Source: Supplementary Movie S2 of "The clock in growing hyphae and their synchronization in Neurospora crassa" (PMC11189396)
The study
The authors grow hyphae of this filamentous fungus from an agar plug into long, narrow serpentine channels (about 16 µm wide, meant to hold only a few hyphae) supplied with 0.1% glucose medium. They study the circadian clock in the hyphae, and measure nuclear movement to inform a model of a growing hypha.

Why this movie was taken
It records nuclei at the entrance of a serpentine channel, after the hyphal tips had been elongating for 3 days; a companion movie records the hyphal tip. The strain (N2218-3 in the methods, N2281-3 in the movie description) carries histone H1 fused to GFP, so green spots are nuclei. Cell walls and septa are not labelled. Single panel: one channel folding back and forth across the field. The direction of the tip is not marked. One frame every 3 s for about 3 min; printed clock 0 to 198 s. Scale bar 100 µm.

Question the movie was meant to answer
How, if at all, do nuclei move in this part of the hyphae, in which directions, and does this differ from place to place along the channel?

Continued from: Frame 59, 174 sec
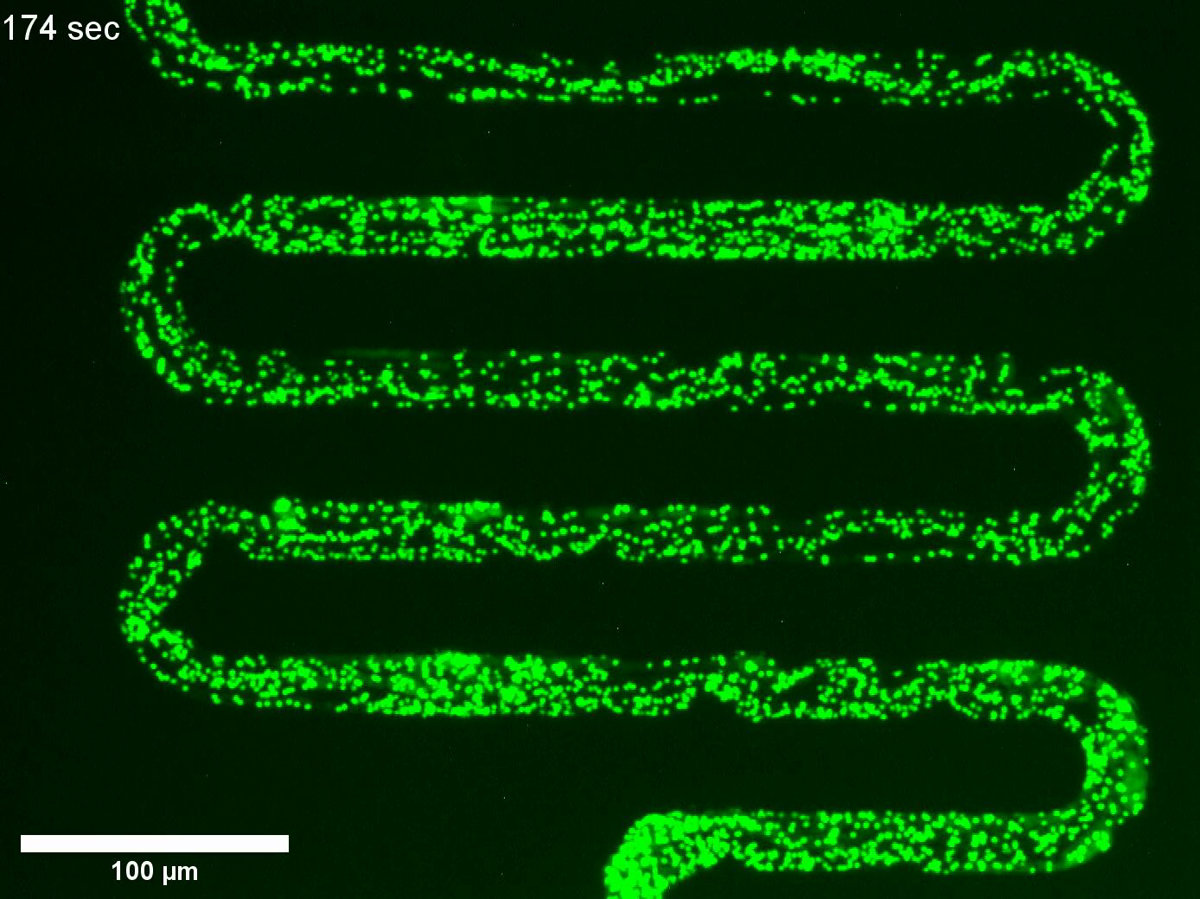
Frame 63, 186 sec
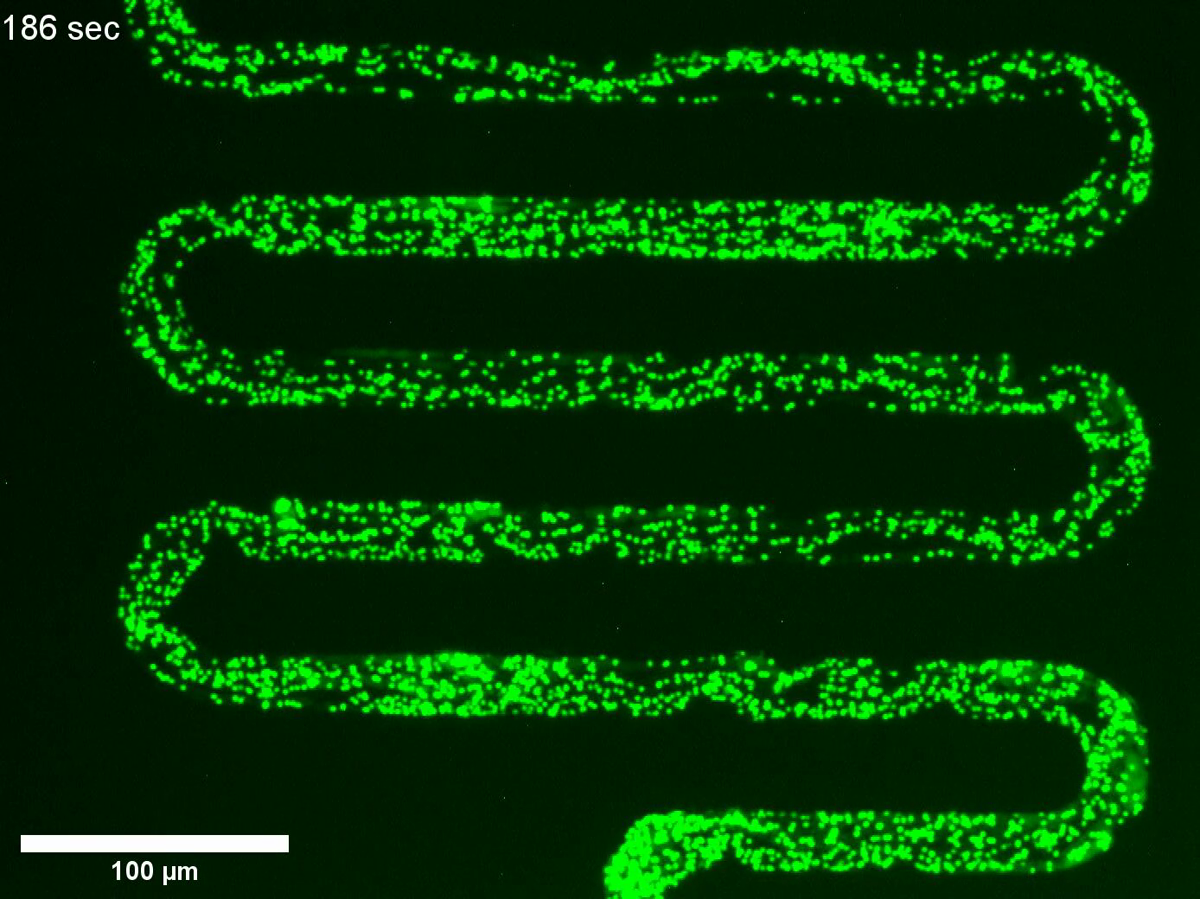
The hyphae keep shuffling nuclei beside fixed ones, and most alignments seen 12 s ago do not last. In the first right-hand bend, the inner-wall file breaks up and leaves that side sparser. The thin lane itself is still marked by a few nuclei, so its hypha probably persists while nuclei spread unevenly along it; no nuclei are being delivered through it in one direction.

Early in the third run, nuclei pack more closely along the lower wall, while a few upper-wall nuclei a few micrometres away hold their places throughout. A common current should have moved both, so the upper nuclei are probably anchored, in stagnant cytoplasm or in a neighbouring hypha.

In the fourth run, nuclei between the bright clumps change spacing but keep their lengthwise rows, and the round core stays put. Rows that last while their nuclei reshuffle are best explained by narrow hyphae side by side, their walls keeping nuclei in line; long vacuoles are the main alternative. The second right-hand bend keeps its hazy pocket, still consistent with a vacuole. No shared channel-wide direction appears.

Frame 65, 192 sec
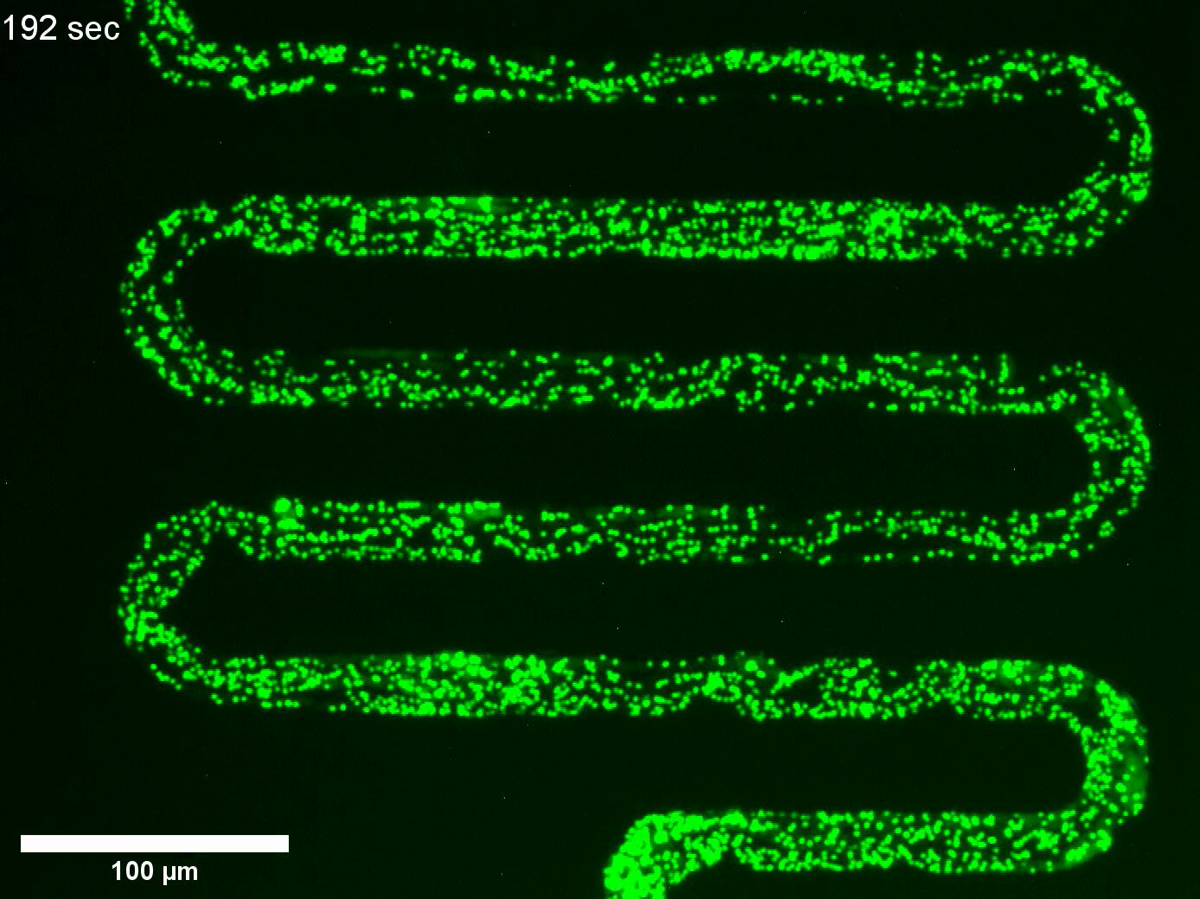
The hyphae keep mixing nuclei locally, and the main boundaries again hold. In the fourth run, lengthwise rows between the bright clumps change spacing within each row but stay distinct. Nuclei hardly ever pass between the lower-wall row and the one above it, so these two are probably side-by-side hyphae separated by walls; long vacuoles are a weaker alternative. The lower-wall row still ends bluntly at the arch-shaped notch, within about 1 µm, which suggests a fixed edge, such as a hypha's end or bend, rather than a passing vacuole.

In the second left-hand bend, nuclei keep a straight oblique inner margin that narrows toward the outer wall. This is probably the hypha's own edge as it cuts across the bend, and nuclei crowd where it is narrowest without visibly jamming or surging through.

Isolated upper-wall nuclei early in the third run remain still while the lower nuclei rearrange. Mobility therefore differs from lane to lane. Over these 6 s nuclei typically shift by about 0.4-0.8 µm and the average along any run is 0.1 µm or less, so the fixed pattern does not hide a stream.

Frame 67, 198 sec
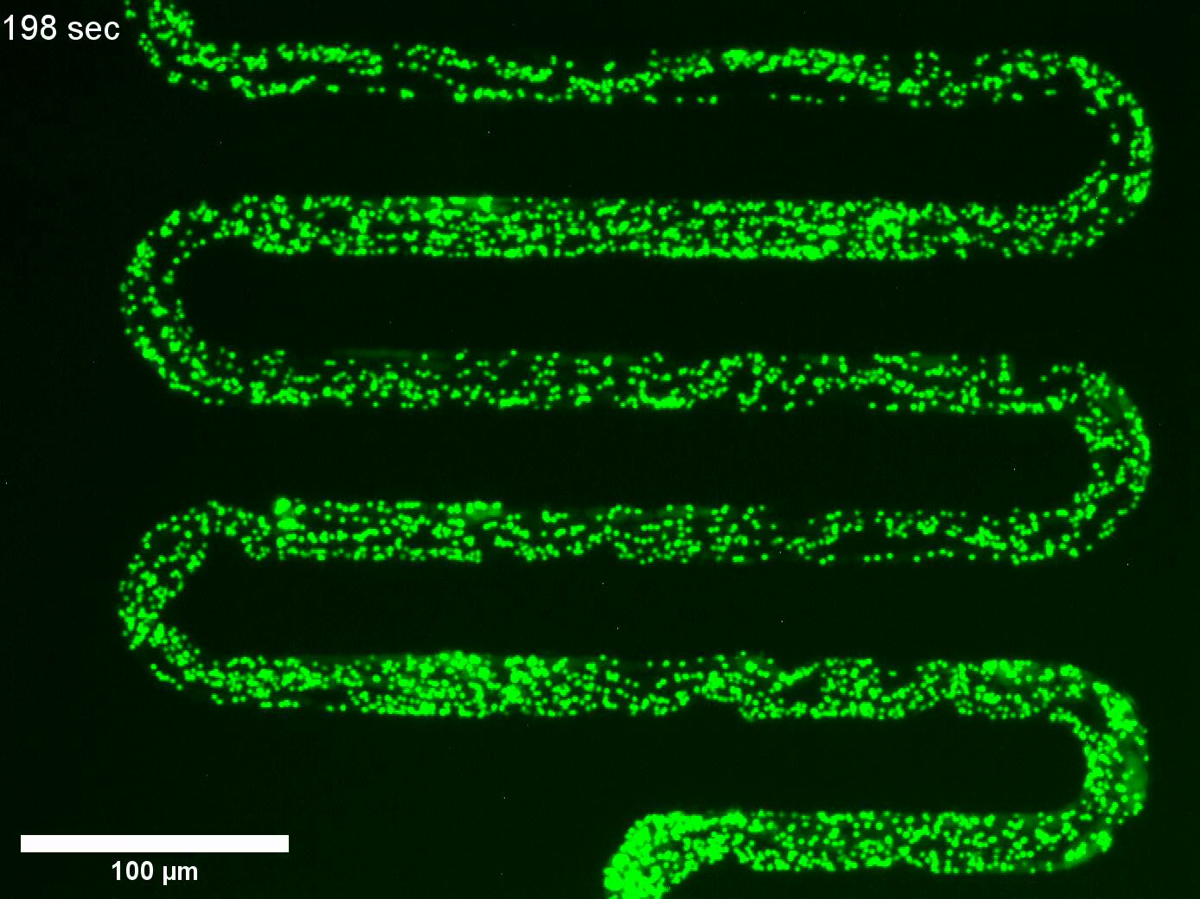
The hyphae end the recording still shifting nuclei beside boundaries that stay put. In the fourth run, nuclei beneath the round core of the bright clump line up at a blunt transverse edge, and a break about 4 µm wide separates them from the group leading into the second left-hand bend. Nuclei spanned this place less than 20 s earlier, so a septum is unlikely and the break is probably another chance opening. The core itself stays fixed. The lengthwise rows and the blunt end at the arch-shaped notch also persist.

Over 198 s, nuclei in these older hyphae wander rather than travel. Those that can be followed typically end about 1 µm from their start after 15 s, going either way equally, and average drift is below 0.005 µm/s in every run. Neighbours more than a few micrometres apart do not move together, as they would in a stream. At several narrow transverse lines no followed nucleus crosses, although nuclei move on both sides; these are probably septa whose pores are closed or too narrow. Wall and septum labels would test that, and microtubule depolymerisation would show whether motors drive the wandering.

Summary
Histone H1-GFP shows hyphae, three days behind their growing tips, filled with nuclei throughout the channel. Over 198 s, nuclei wandered within a layout that barely changed. The lower channel end stayed packed, the top run stayed sparse, and the second-run patch kept its edge. So did the arch-shaped notch and round bright core in the fourth run.

Local changes were brief. A fourth-run gap toward the second right-hand bend opened at 114 and 150 s and refilled by 126 and 162 s, with nuclei passing freely through the site. Beside the second bright clump, nuclei cleared the middle lanes by 54 s and returned by 66 s, but the lower-wall hypha kept a break there that followed nuclei did not cross.

Local shuttling explains this; streaming does not. Neighbouring nuclei lie about 3 µm apart and typically step 0.3 µm in 3 s, so most can be followed, and they show no common displacement. Elsewhere in *Neurospora*, streaming can reach 60 µm/s (PMC2694278), and both bulk flow and dynein move nuclei (PMC10411585).

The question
Nuclei do move, mainly along the hyphae and equally in both directions. The typical nucleus is displaced by about 0.7-1.1 µm after 15 s, and average drift is below 0.005 µm/s in every run. Spread along the hypha grows with time and then slows (mean squared displacement 1.4 µm² at 15 s, 4.5 µm² at 60 s), as for confined wandering, though longer tracks favour slower nuclei. Nuclei a few micrometres apart move independently, so this is not a weak flow reversing direction.

Mobility varies with place. It is greatest in the top run and lower in the fourth to sixth runs. Wide hyphae are mobile, whereas many nuclei in thin lanes along the walls move under 0.3-0.4 µm; about 6% of nuclei followed for a minute are nearly still.

The companion movie of a hyphal tip differs: there nuclei drift tipward at about 0.065 µm/s behind a tip advancing about 0.1 µm/s, slowing to 0.01-0.02 µm/s farther back. Net transport therefore fades with distance from the tip and is undetectable here.

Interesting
1. At several narrow transverse lines, for example in the first, fourth, fifth and sixth runs, no followed nucleus crosses in 198 s although nuclei move on both sides. They are probably septa. Septal pores can be plugged, stopping streaming (PMC7600787), but a wandering nucleus may also rarely find an open pore. I am confident of the lines, less so of closed pores; septal and plug markers would test this.

2. A round bright core in the fourth run and hazy patches, including one in the second right-hand bend, stay put throughout. They could be vacuoles holding GFP from degraded nuclei, which would suggest nuclear turnover in older hyphae; out-of-focus nuclei could also cause haze. Confidence is low. A vacuole dye and autophagy mutants would test this.

3. Nuclei keep to lengthwise rows in the fourth run and almost never pass between the lower-wall row and the next, so these are probably separate narrow hyphae. Each nucleus tends to keep its direction for about 3 s, and a few are drawn into streaks (120 s), which hints at motors rather than purely thermal motion. Confidence is moderate; microtubule depolymerisation would test it.

